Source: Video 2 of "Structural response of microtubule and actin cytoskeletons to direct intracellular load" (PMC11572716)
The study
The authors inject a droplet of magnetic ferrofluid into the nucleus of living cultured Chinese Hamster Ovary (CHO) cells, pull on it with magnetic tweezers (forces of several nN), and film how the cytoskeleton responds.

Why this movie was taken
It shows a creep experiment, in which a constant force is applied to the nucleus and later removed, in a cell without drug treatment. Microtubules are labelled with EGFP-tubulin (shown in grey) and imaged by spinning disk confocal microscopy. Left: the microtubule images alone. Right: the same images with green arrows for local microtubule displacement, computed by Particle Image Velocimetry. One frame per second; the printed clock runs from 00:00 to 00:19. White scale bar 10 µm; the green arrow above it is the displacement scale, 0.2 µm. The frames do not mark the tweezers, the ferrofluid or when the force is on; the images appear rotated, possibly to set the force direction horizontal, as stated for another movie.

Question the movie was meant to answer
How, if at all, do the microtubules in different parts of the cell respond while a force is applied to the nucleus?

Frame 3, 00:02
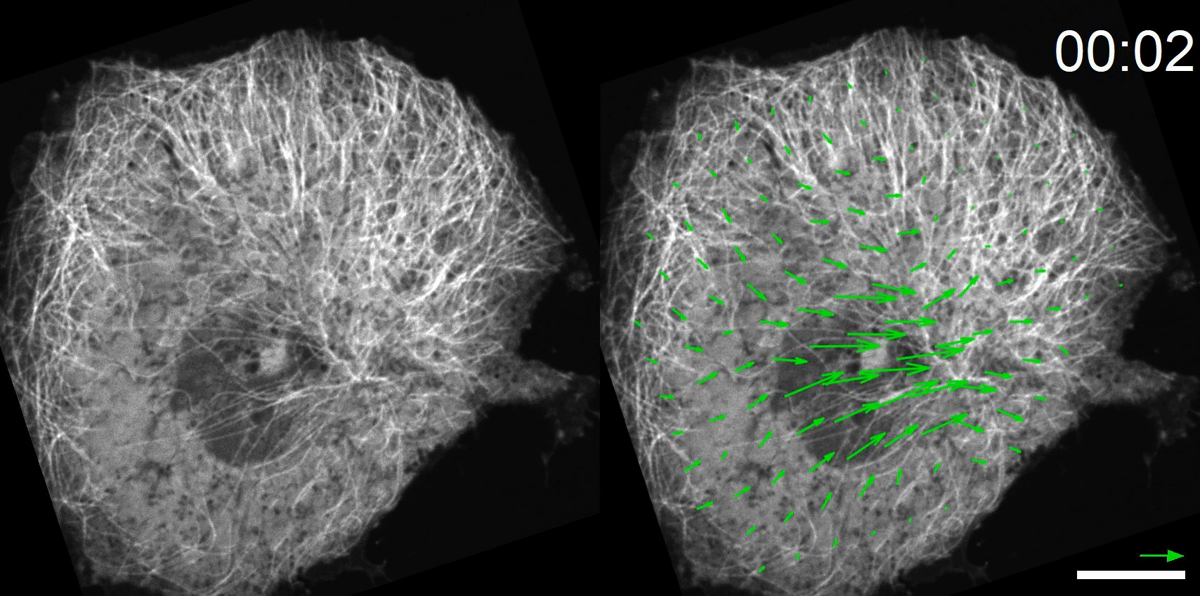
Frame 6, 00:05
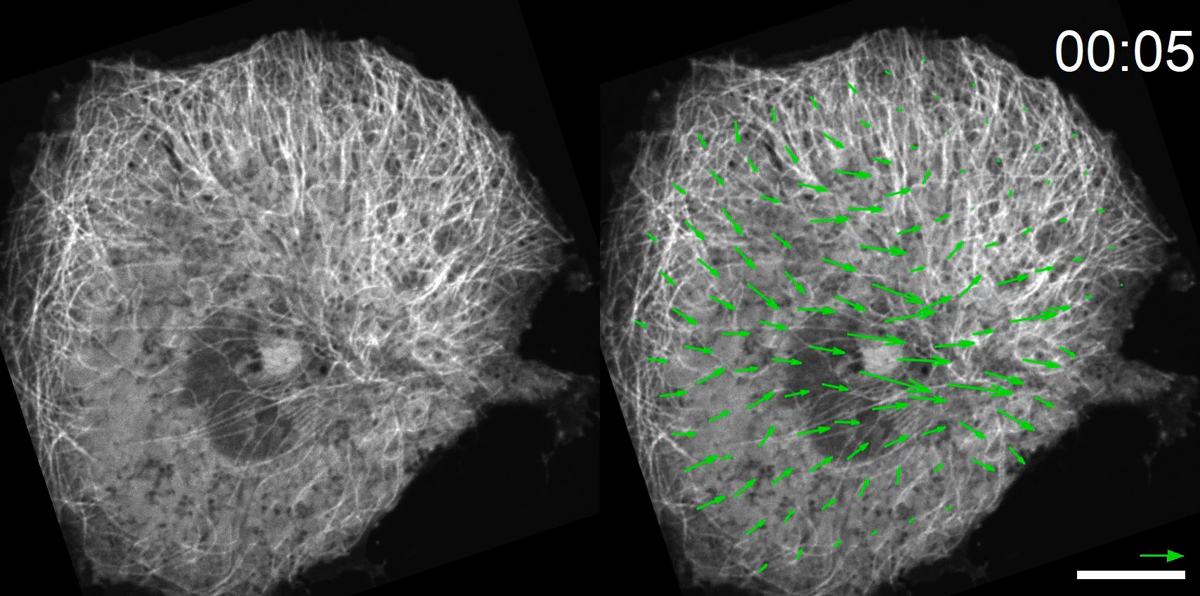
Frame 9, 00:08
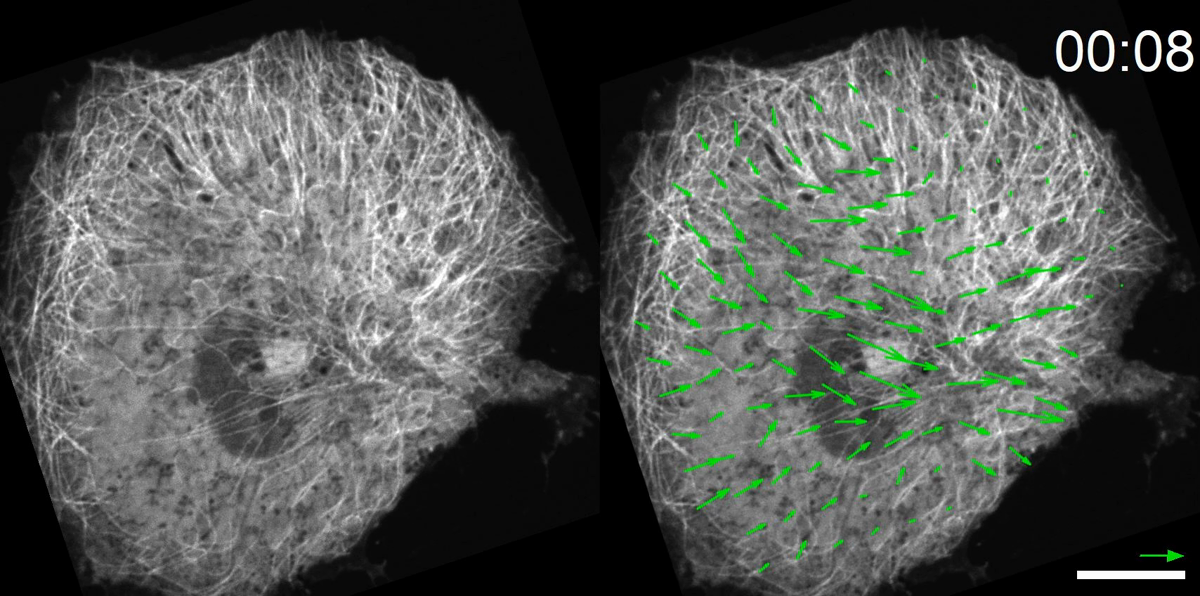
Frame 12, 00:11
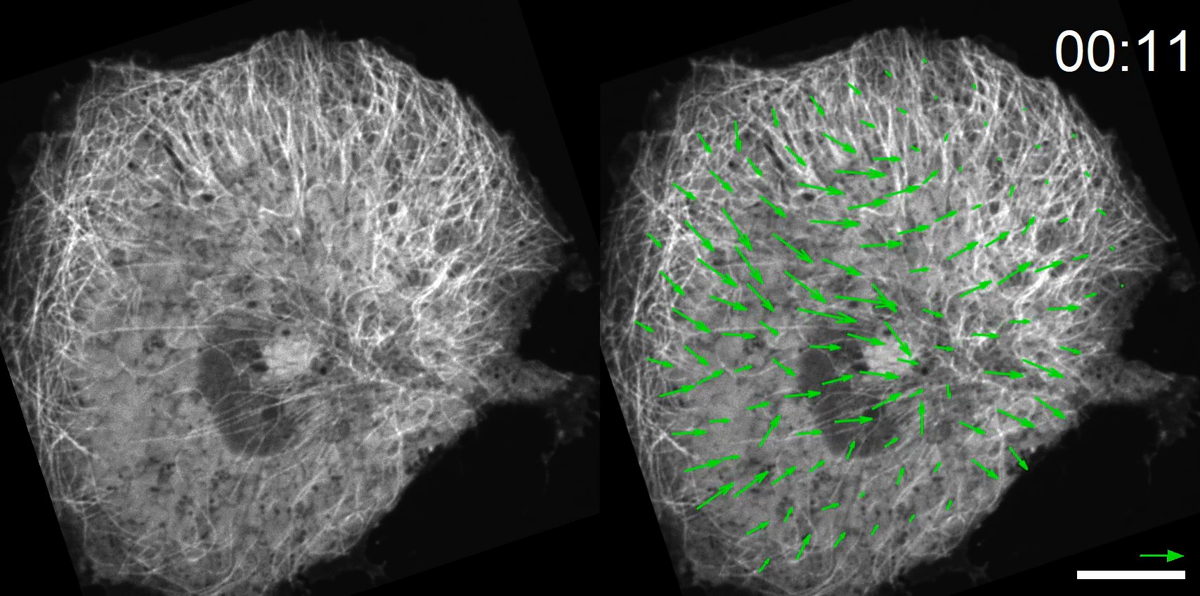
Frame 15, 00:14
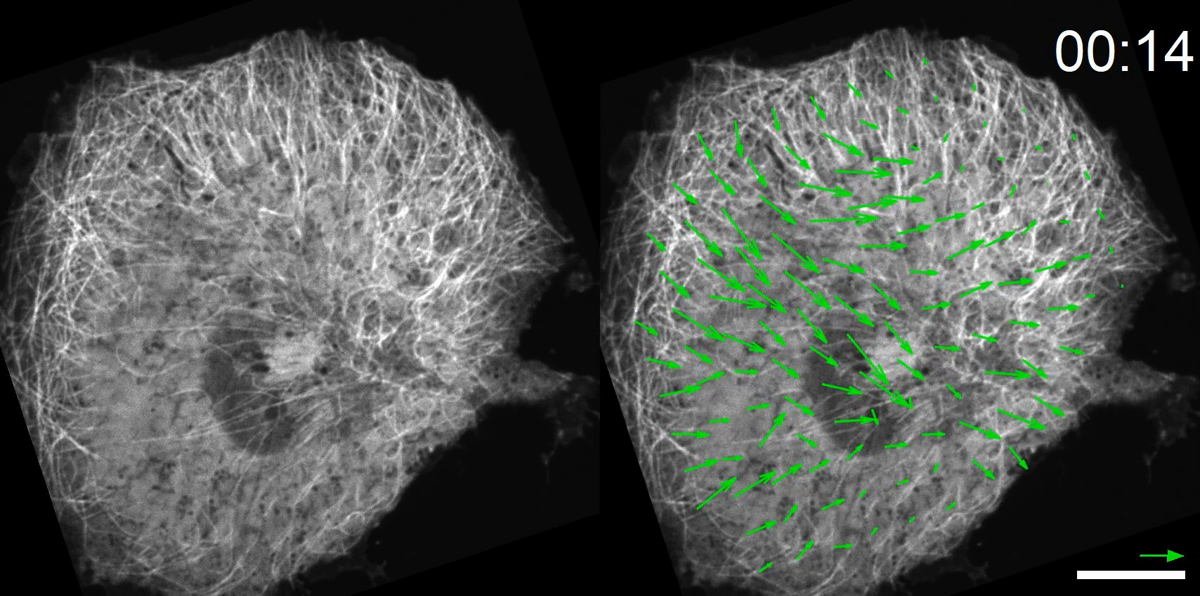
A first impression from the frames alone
A sharply bounded tubulin-rich patch replaces the dark patch within about two seconds and is then drawn out along the pull. The frames show a faint bright patch by frame 2 that is distinct by frame 3, brighter than neighbouring cytoplasm. It lengthens forward and becomes streaked but never spreads through the dark nuclear lobe. Soluble tubulin is normally excluded from the interphase nucleus, and tubulin entering through a tear would be expected to spread. I infer that the droplet, or the part of the nucleus holding it, moved forward or out of focus and cytosol filled an indentation or wake. The excess brightness is unexplained: it could be organelle-poor cytosol drawn in faster than organelles and filaments, a separation of fluid from network under load. A local rupture with tubulin held by chromatin, or cytoplasm brought into focus by nuclear tilt, remain alternatives.

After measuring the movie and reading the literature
Clear cytosol appears behind a pulled nuclear droplet
When a magnetic droplet injected into a cell's nucleus is pulled, a smooth bright region that looks like cytosol poor in organelles replaces the droplet's dark image within seconds, in all three tubulin-labelled pulls available, and it fades after release in the two that were filmed that far.

What cannot be tested comes first: these movies show one plane and one label, so depth, the nuclear envelope and fluid speed are not measured.

The bright patch itself is real. It appears in three of three tubulin-labelled pulls: the main cell (Videos 1 and 2 are one event), a latrunculin-treated cell (Video 4), and Video 5, where the dark body sits at the crop edge. The single actin-labelled pull shows no fill, but is a weak negative.

In the main cell the dark spot is the ferrofluid, as Fig. 1b shows. When the force comes on, the place where it lay brightens from 53 to 154 in two seconds. Strips farther forward follow, and the area grows from 2 to about 15 square microns. After release the patch fades from 1.4 to 1.1 times cytoplasm. Video 5 shows the same order: dark, bright, then back to reference level.

The material looks like clear cytosol. It is smooth and poor in organelles, and in the latrunculin cell it is no brighter than clear cytosol present before the pull. The first reader's excess brightness therefore needs no concentrated tubulin.

My best reading is that organelle-poor cytosol fills a space outside the nuclear envelope as the droplet and the nuclear surface over it move forward and out of plane. In the latrunculin cell the first crescent lies inside a nucleus-grey ring, so it probably entered from above or below. The patch front advances about 5 microns while nearby material moves 1.4-2.0.

One added measurement went against this as proof of filling. The dark nuclear lobe in the main cell shrinks in plane from 46 to 14 square microns and partly returns. That is a large plane or shape change, and could by itself bring existing cytosol into view. I therefore lowered new filling to 0.55 and raised plane change to 0.28. The same measurement speaks against a tear: the lobe's median brightness stays at 71-73 during the pull. A walled-off cavity is not excluded.

The paper prints the patch in Fig. 1b, inside the drawn nuclear outline, without comment, and describes cohesive movement with several percent nuclear deformation. The lobe shrinkage suggests that this outline hides tilt or shape change (inference).

The nearest opened work, PMC13008352, establishes fluid moving through cytoplasm as through a sponge. What remains new is an imaged clear region beside a pulled, droplet-loaded nucleus, in three recordings. I rate it a new case of a known kind, of moderate interest.

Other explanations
Existing clear cytosol brought into focus by lifting, tilting or shape change of the nucleus, without new filling (0.28). For: V1 lobe area 46 to 14 um2, reversible; droplet defocus; notches before the pull. Against, only weakly: ordered growth over 20 s; slow fading over 35 s or more in V1 and V5.
Tear with cytosolic tubulin held in a cavity inside the nucleus (0.08). For: starts inside the nuclear outline, and in V4 inside a nucleus-grey ring. Against: V1 lobe median flat at 71-73 during the pull, V4 nuclear minimum falls 102 to 73, fading after release. A resealed or walled cavity is not excluded.
Ferrofluid shadow moving off cytoplasm that was always there (0.07). For: opaque droplet with soft edge; in V1 and V5 a dark body returns. Against: regions the returning body does not cover still fade in V1 (1.4 to 1.1) and V5 (245 to 81, partly general dimming).
Local tubulin polymerisation or condensation (0.02). Against: no resolved filaments; V4 patch 192-210 against clear cytosol 202-210 before the pull.
Splice, gain or bleaching: rejected for onset.

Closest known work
PMC11572716 (source, opened): the same events; patch printed in Fig. 1b, not named.
PMC13008352 (eLife 2026, opened, passages only): nearest known result. Cytoplasm behaves as a fluid-filled sponge; local surface deformation drives intracellular flow over microns and seconds, with pore size set by cytoskeleton and organelles. Same principle of fluid moving relative to solid. Left as new here: an imaged organelle-poor region beside a droplet-loaded nucleus under internal pull, and its fading after release. I saw no such region in the passages read.
PMC11436441 (abstract only): poroviscoelastic theory of cytoplasm.
PMC8657813, PMC9617480, PMC8928808 (abstracts only): nuclear envelope rupture and repair; relevant to the tear rival, different assays.
From memory, untested: blebs fill first with organelle-poor cytosol.
Nine searches, limited to openly licensed titles and abstracts, gave no direct match.

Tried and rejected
Bleaching or gain at onset: V1 reference and field steady; in V5 the field dims by half, so only ratios to the reference are usable for its fading. Whole-field focus change at onset: rejected by peripheral sharpness; local plane change is not rejected and is supported by lobe shrinkage. Excess tubulin concentration: not required. V4 patch area: unusable, merges with clear perinuclear cytosol. V1 area failed at frames 30-31, where the patch had moved off the seed. A first V4 ring measurement crashed and was rerun. Late rise of unsegmented nuclear boxes (65 to 76) looked like tubulin entry; the segmented lobe median stayed flat. The fixed V1 patch box after about frame 58 is contaminated by the returning dark body. V3 as a clean negative control: not a fair test.

